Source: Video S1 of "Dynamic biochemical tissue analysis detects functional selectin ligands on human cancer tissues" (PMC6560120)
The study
The authors coat polystyrene microspheres (mean diameter 10 µm) with a selectin or an antibody and perfuse these "probes" over sections of human tissue in a parallel plate flow chamber at a set wall shear stress. They use this to test tissue for selectin ligands that work under flow, and compare it with static immunostaining.

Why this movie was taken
It is the P-selectin probe run on one colon cancer sample, a signet ring cell carcinoma (T4N1M0) from a 22-year-old patient. The tissue is a formalin-fixed, paraffin-embedded section, not living. Probes carry recombinant human P-selectin-Fc and appear as black circles; there is no fluorescent marker. For the matching figure, probes were perfused at 250,000 per mL and 0.50 dyne/cm². Control runs (human IgG probes, or EDTA to remove calcium) are in other movies. Single inverted-microscope view; video for analysis was captured at 10 frames per second, but the playback timing of this file is not stated. No clock or scale bar is printed, and flow direction is not given.

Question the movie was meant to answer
How do P-selectin-coated probes behave at the surface of this tissue under flow, and does this differ between regions of the section?

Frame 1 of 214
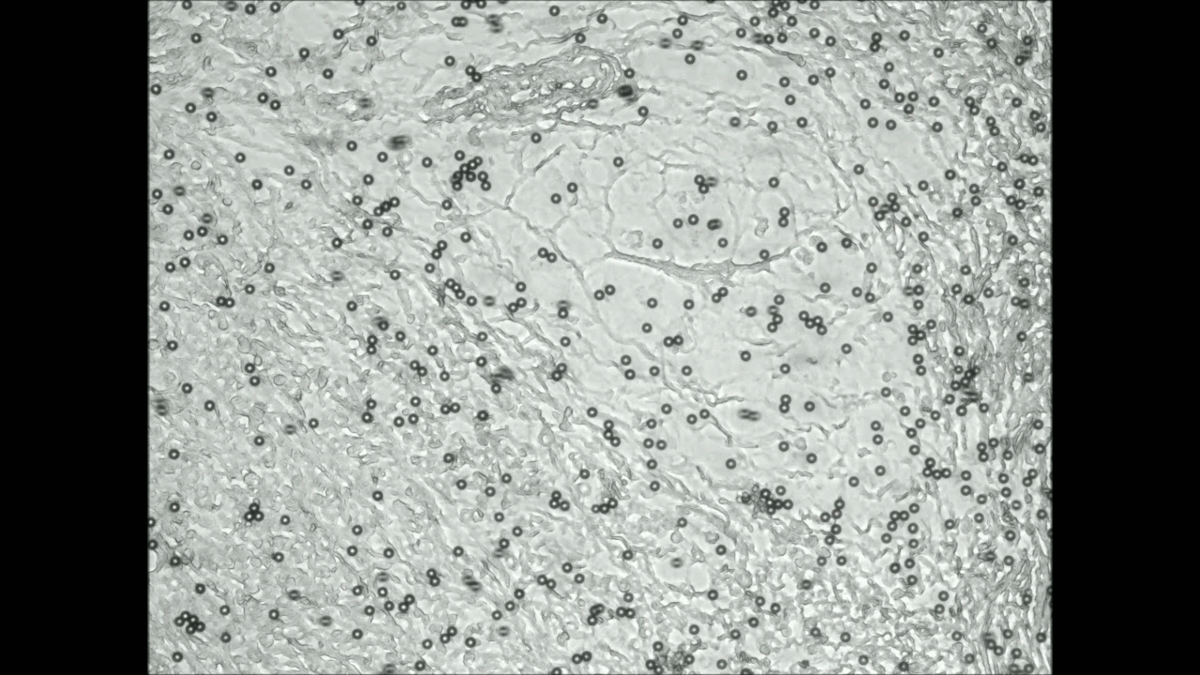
The system is a lectin-ligand contact under shear. In the body, activated platelets and endothelium display P-selectin, which binds in a calcium-dependent way to sialylated, fucosylated glycans (such as sialyl Lewis x), often on mucin-like proteins. Its bonds form and break fast enough for cells to tether and roll, and tumour cells carrying such ligands may use them to arrest during metastasis. Here the geometry is inverted: the tumour is a fixed section, so nothing in it can respond, and the 10 µm probes carry the P-selectin. The movie tests whether ligands preserved in the tissue can capture or slow them against flow.

The tissue is uneven. Densely textured cellular and fibrous areas surround a pale, smooth region crossed by thin septa, probably pools of extracellular mucin, although unstained tissue cannot confirm this. Probes are already abundant, so perfusion began before this frame. Most are crisp rings, consistent with stationary or slow probes close to the surface, on both pale and dense areas and sometimes in small clusters. A minority are doubled or smeared along a shared axis, as expected of faster probes carried by the flow. One frame cannot separate firm binding, rolling and simple settling; displacement over the coming frames will.

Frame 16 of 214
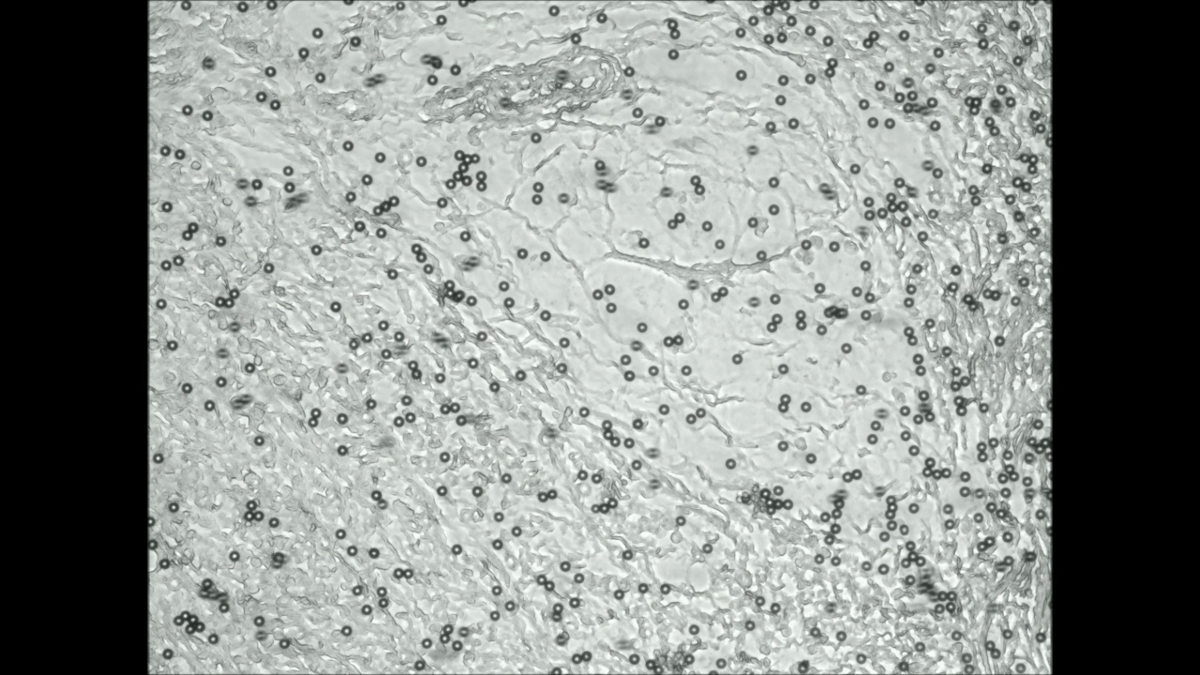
The surface is holding probes back against the flow, and the bound population now splits into two behaviours. Many sharp probes creep in one shared direction, from the dense right-hand margin toward the cellular tissue on the left. They advance about half to one and a half probe diameters in 15 frames, while about half of the probes keep their positions. Smeared probes share that axis but move about seven diameters per frame, so they are probably free or barely interacting. Capture is also visible: a sharp doublet moving about three and a half diameters per frame stops over the pale pool at frame 8 and then holds.

This contrast supports rolling and firm arrest rather than settling alone: a 10 µm sphere free near the wall at this shear should travel more than a diameter per frame if frames are 0.1 s apart. Probably P-selectin bonds break at each creeping probe's trailing edge as new ones form ahead, while arrested probes have more bonds or are snagged on surface relief.

Both behaviours occur over the pale pools and the cellular tissue, so ligand may be present in each. Calcium dependence needs the EDTA control.

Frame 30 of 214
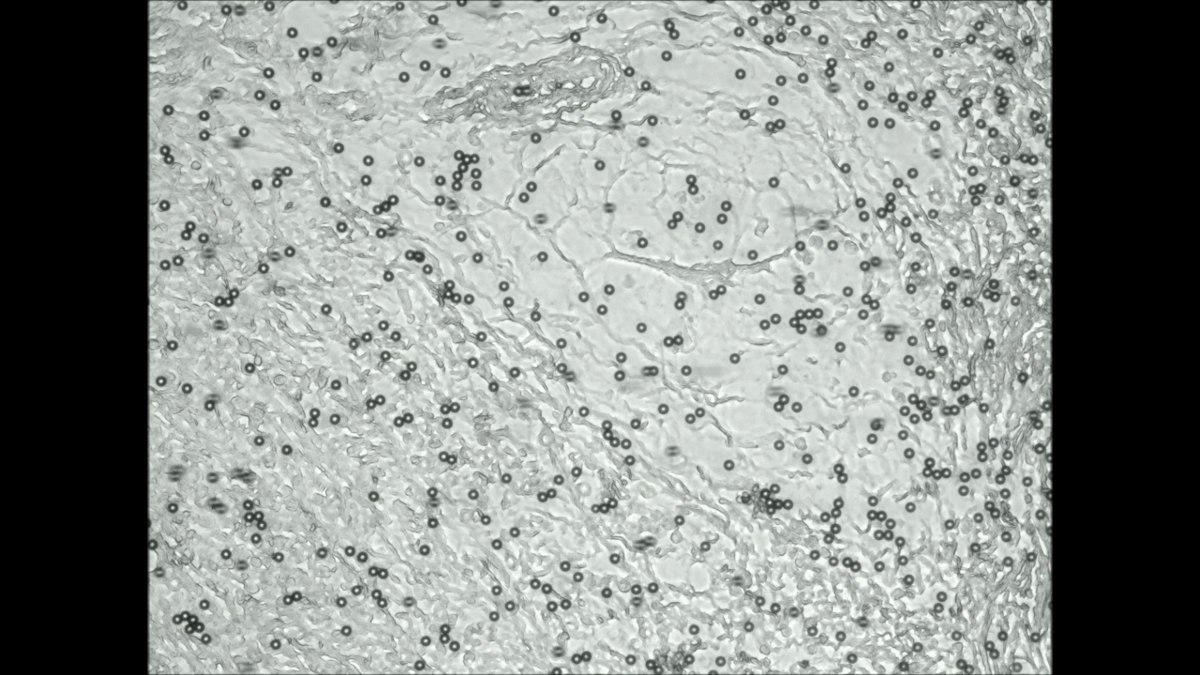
Rolling and firm adhesion persist under the same flow, and rolling now brings held probes together. Over the pale pool, a pair that was already held stays in place when a blurred clump crosses it at frame 16. It then rolls a little over two diameters, turning as it goes, and packs against another bound pair by about frame 23, forming a short row. Other clumps cross at the same time, so a push or altered flow may have helped to load its rear bonds. The held pair downstream may stop it by contact or by slowing the local flow, or it may have met more ligand there. Another probe later slides along the row at one and a half to three diameters per frame and leaves, so contact with held probes does not guarantee capture.

An out-of-focus clump of probes is a useful internal comparison: it crosses most of the section at a steady rate of about eight probe diameters per frame, without slowing over any tissue type, so it is probably above bond reach. Many sharp probes over the pool meanwhile move less than one diameter in 14 frames. Some over the upper left tissue advance one to two and a half diameters, while neighbours stay fixed. Ligand density probably varies locally, but surface relief could also contribute, and these few tracks do not establish a regional difference.

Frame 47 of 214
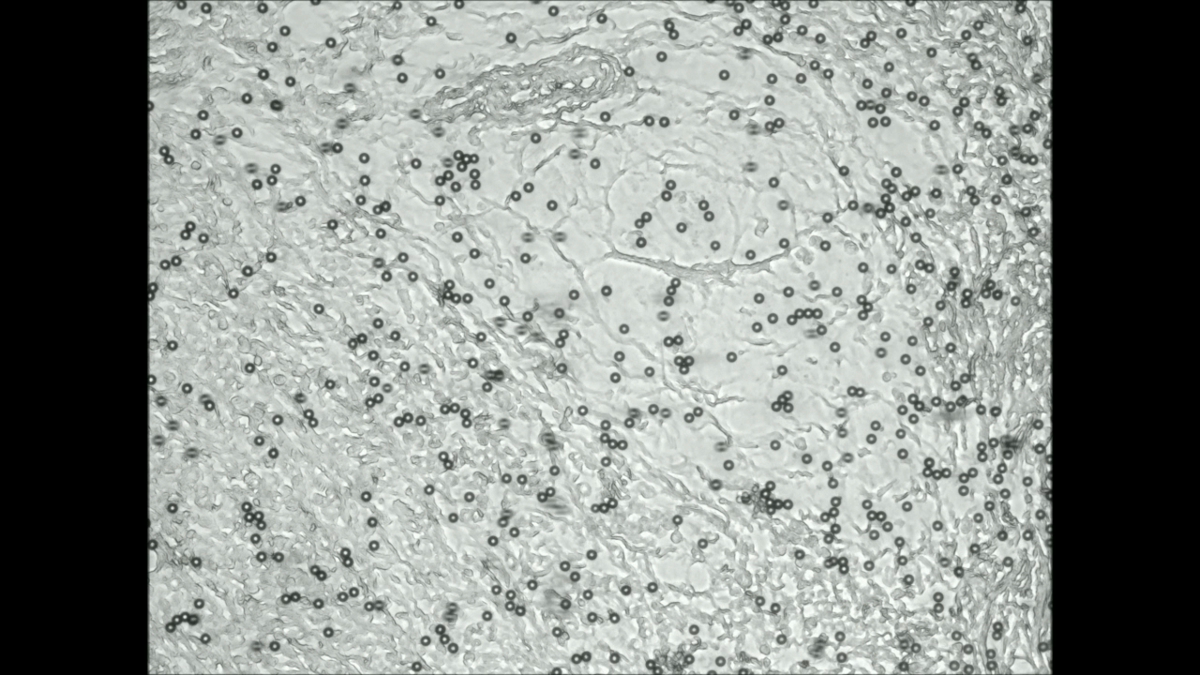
P-selectin contacts over the pale pool now show the uneven mechanics of rolling. Within one smooth, septum-bounded compartment, a pair of probes advances about three diameters, another pair and a single probe about two, yet two neighbours on the same surface barely move. Another probe pauses for several frames, then steps forward and passes its partner. Probably a few bonds carry each probe at any moment: it holds while they last and advances when the rear ones break before new ones form. Surface relief is a weaker explanation here because the tissue looks smooth, but patchy ligand and unequal P-selectin coating remain possible.

Capture also continues. A fast doublet crossing the pool appears to slow and halt against an already held probe, making a compact trio. As with the earlier row, collision or local slowing of flow may have assisted the bonds. The established row of four and many single probes stay fixed, so firm holding persists beside rolling.

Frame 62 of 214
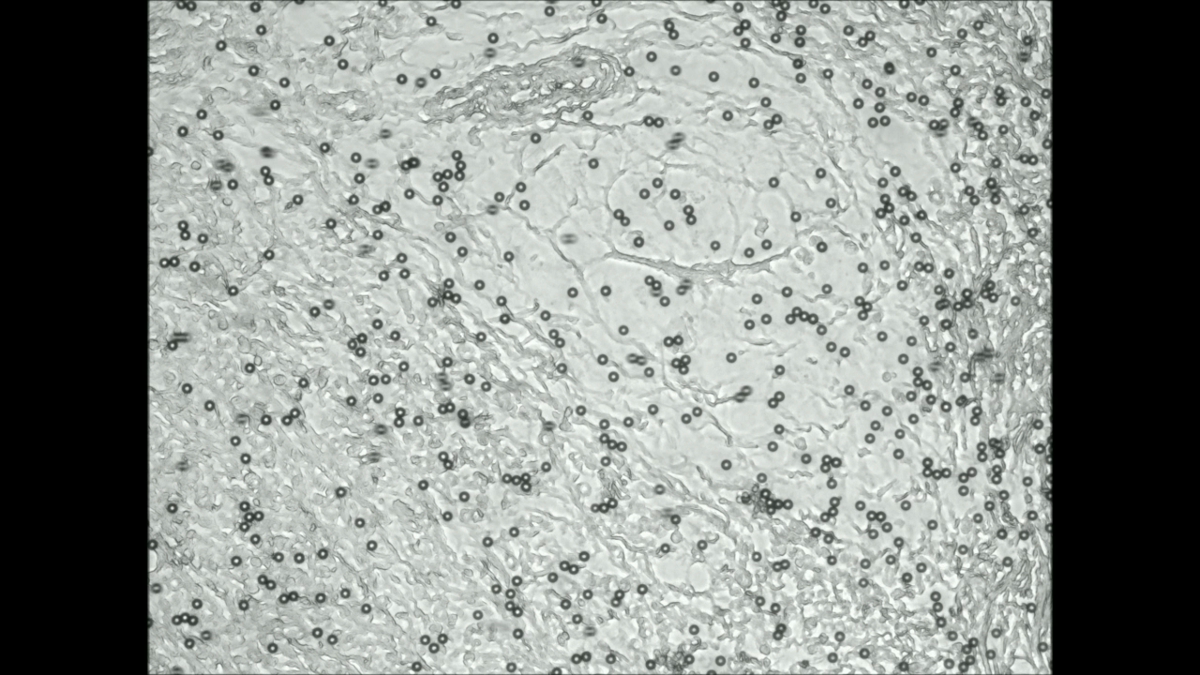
Release and rearrangement now show the other side of adhesion: P-selectin contacts can be lost, and crowded probes may help break them. A cluster over the cellular tissue left of the pool loses two probes within a few frames, just as a fast probe reaches it. A smeared doublet soon appears about five diameters downstream, probably those two. A compact group over the lower pool also shrinks to a pair. The row of four, fixed until now, becomes tilted after free probes pass close by. Collision or altered local flow probably loaded the bonds, though spontaneous dissociation is possible.

In the septum-bounded compartment, rolling continues at about one to two diameters. One pair turns as it advances because its upper member outpaces its partner, while the same two slow neighbours hardly move. That repeat favours locally dense ligand or better-coated probes over chance pauses. Firmly held groups also persist in the tissue.

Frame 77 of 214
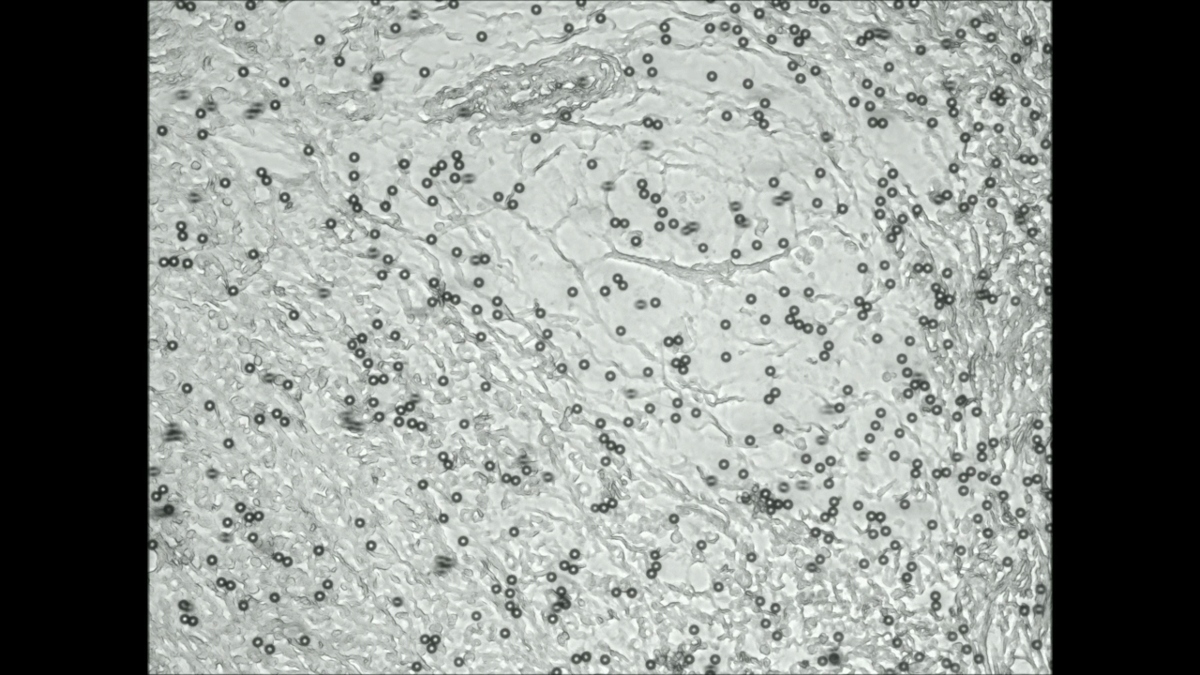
Adhesion strength differs between P-selectin contacts: some withstand passing traffic, while others let go after a hold. A tight trio and neighbouring doublet over the lower pool keep their places even though a fast, smeared clump passes across or very near them. Close traffic therefore does not necessarily break contacts, perhaps because several bonds share the load here or the clump passed above them.

Below the curved septum, a pair instead stays nearly still for about seven frames. It then starts to turn and roll, about three frames before a third probe is seen beside it. One of the three is gone in the next frame, and the remaining pair ends about three and a half diameters from where the first pair held, while a nearby single probe moves about one. Because the roll began first, contact with the newcomer did not start it. Its rear bonds probably failed unequally, turning the pair, and the newcomer may have knocked away or replaced one member.

Within the septum-bounded compartment, several probes roll one to three diameters while others barely move. Both behaviours therefore continue on the same smooth surface, favouring local or probe-to-probe differences in bonding over a simple tissue-type effect.

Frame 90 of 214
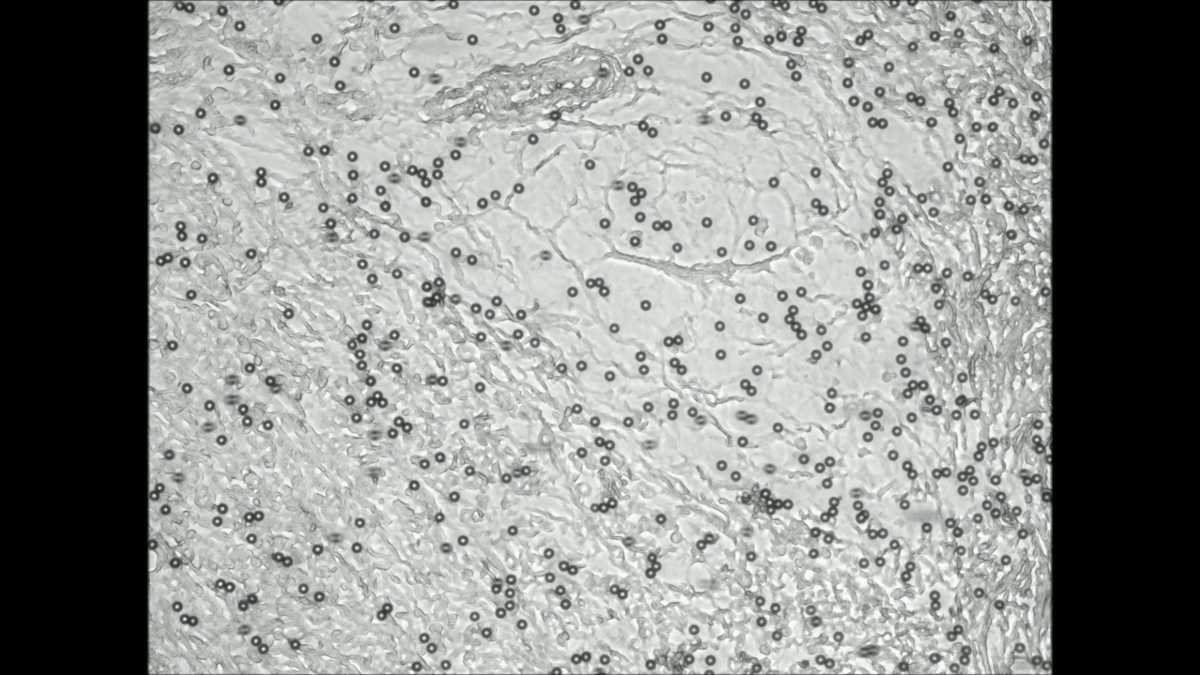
P-selectin contacts now show rolling as alternating holds and steps, even for probes travelling together. Below the curved septum, the pair that jumped earlier first creeps, then steps forward more than a diameter within about two frames and slows again. It passes a single probe that has not moved, so the step was not a general surge in flow. Probably its few load-bearing bonds failed nearly together before replacements formed, though a free probe close by may have helped.

The trio over the lower pool, which withstood traffic before, is now a pair, so its holding was not permanent. A new probe rests about four diameters downstream beside a held one, possibly the lost member recaptured.

Over the fibrous area left of the pool, another probe holds, then rolls about four diameters and joins a growing cluster at a dark tissue knot. Local ligand could retain probes there, but relief and crowding are equally plausible, so the cluster alone does not show ligand enrichment.

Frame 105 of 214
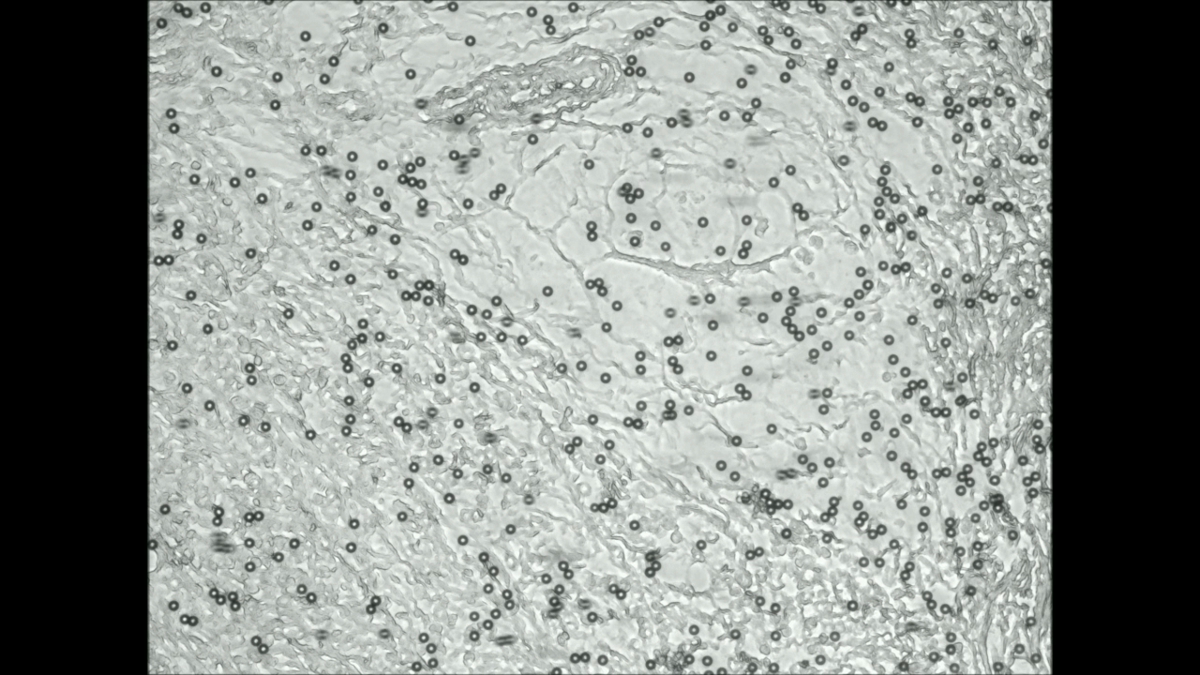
Crowded P-selectin probes release abruptly and can then be recaptured a short way downstream. At the dark tissue knot, the compact cluster opens within about three frames. Its leading probes move roughly two diameters downstream, then hold almost still beside the knot for the remaining dozen frames. This weakens the idea that the knot itself traps probes. Bonds probably failed under crowding or passing traffic, and re-formed with ligand on adjacent tissue, although relief there could also help. A trio over nearby cellular tissue breaks up just as fast, and most of it is swept away.

Over the pale pool, neighbouring contacts still differ. Three clustered probes below the septum move less than half a diameter, while single probes on either side roll about two and a half to three, one slowing as it goes. In the septum-bounded compartment, a second probe halts beside a held one and stays there. Capture, rolling and release thus continue together, with no clear regional difference from these tracks.

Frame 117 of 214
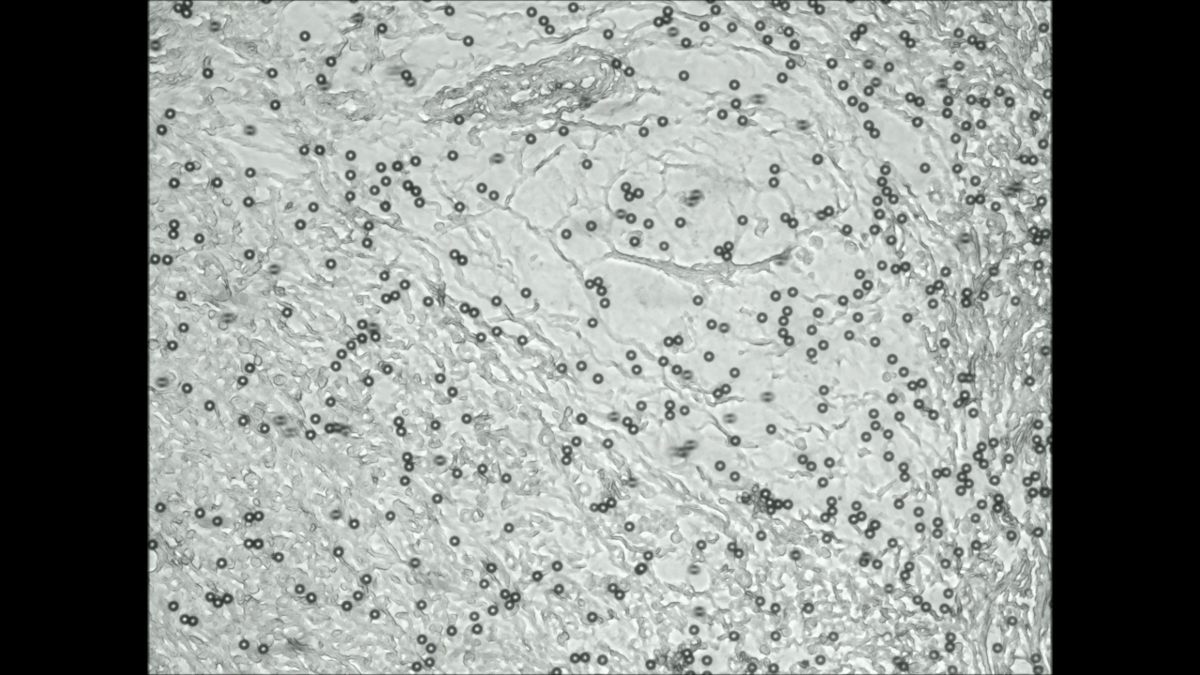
P-selectin contacts keep forming and failing one probe at a time, so neighbours can part. A vertical pair beside the septum-bounded compartment splits: the upper probe holds while the lower one moves off, mostly within about four frames, then slows to a creep after about two and a half diameters in all. Since both face nearly the same flow, they probably differ in bond number, through patchy ligand or unequal coating.

Elsewhere, moving probes slow at held ones. Inside the compartment, a pair rolls nearly two diameters and packs against a single fixed probe. Below the curved septum, another decelerates beside the stationary cluster. Contact or sheltering from flow could be giving bonds time to form, so such clusters need not mark dense ligand.

At the dark knot, the recaptured probes hold, then spread roughly two diameters downstream after blurred probes reach them, so that recapture was temporary. One probe on the knot stays fixed throughout, leaving local trapping possible.

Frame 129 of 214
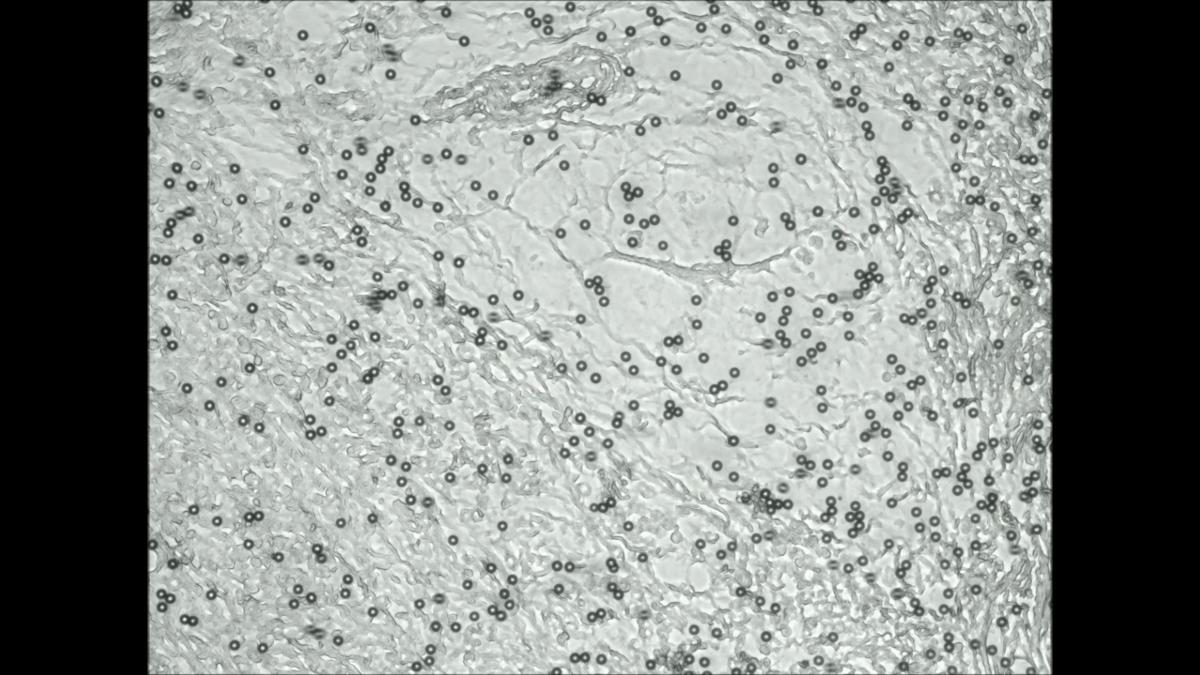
Held P-selectin probes are now gathering later arrivals. At the edge of the pale pool, nearest the dense right-hand tissue, at least two probes stay almost fixed while others roll two to three diameters toward them. The loose group packs into a compact cluster, with the final closing mostly within about two frames. Contact or sheltering from flow probably slows newcomers long enough for bonds to form, though a patch rich in ligand would give the same picture.

Established contacts meanwhile survive disturbance. A trio above the curved septum and the cluster just below its left end keep their places after blurred probes pass beside or over them, suggesting shared load or traffic above bond reach. Yet a lone probe in the right part of the pool, which crept little more than a diameter in about ten frames, then steps about two diameters in each of two frames and is gone. Slow rolling can therefore still end abruptly, probably when its last load-bearing bonds fail together.

Inside the septum-bounded compartment, one probe rolls about two and a half diameters while a nearby trio stays put, so adhesion still differs within one region.

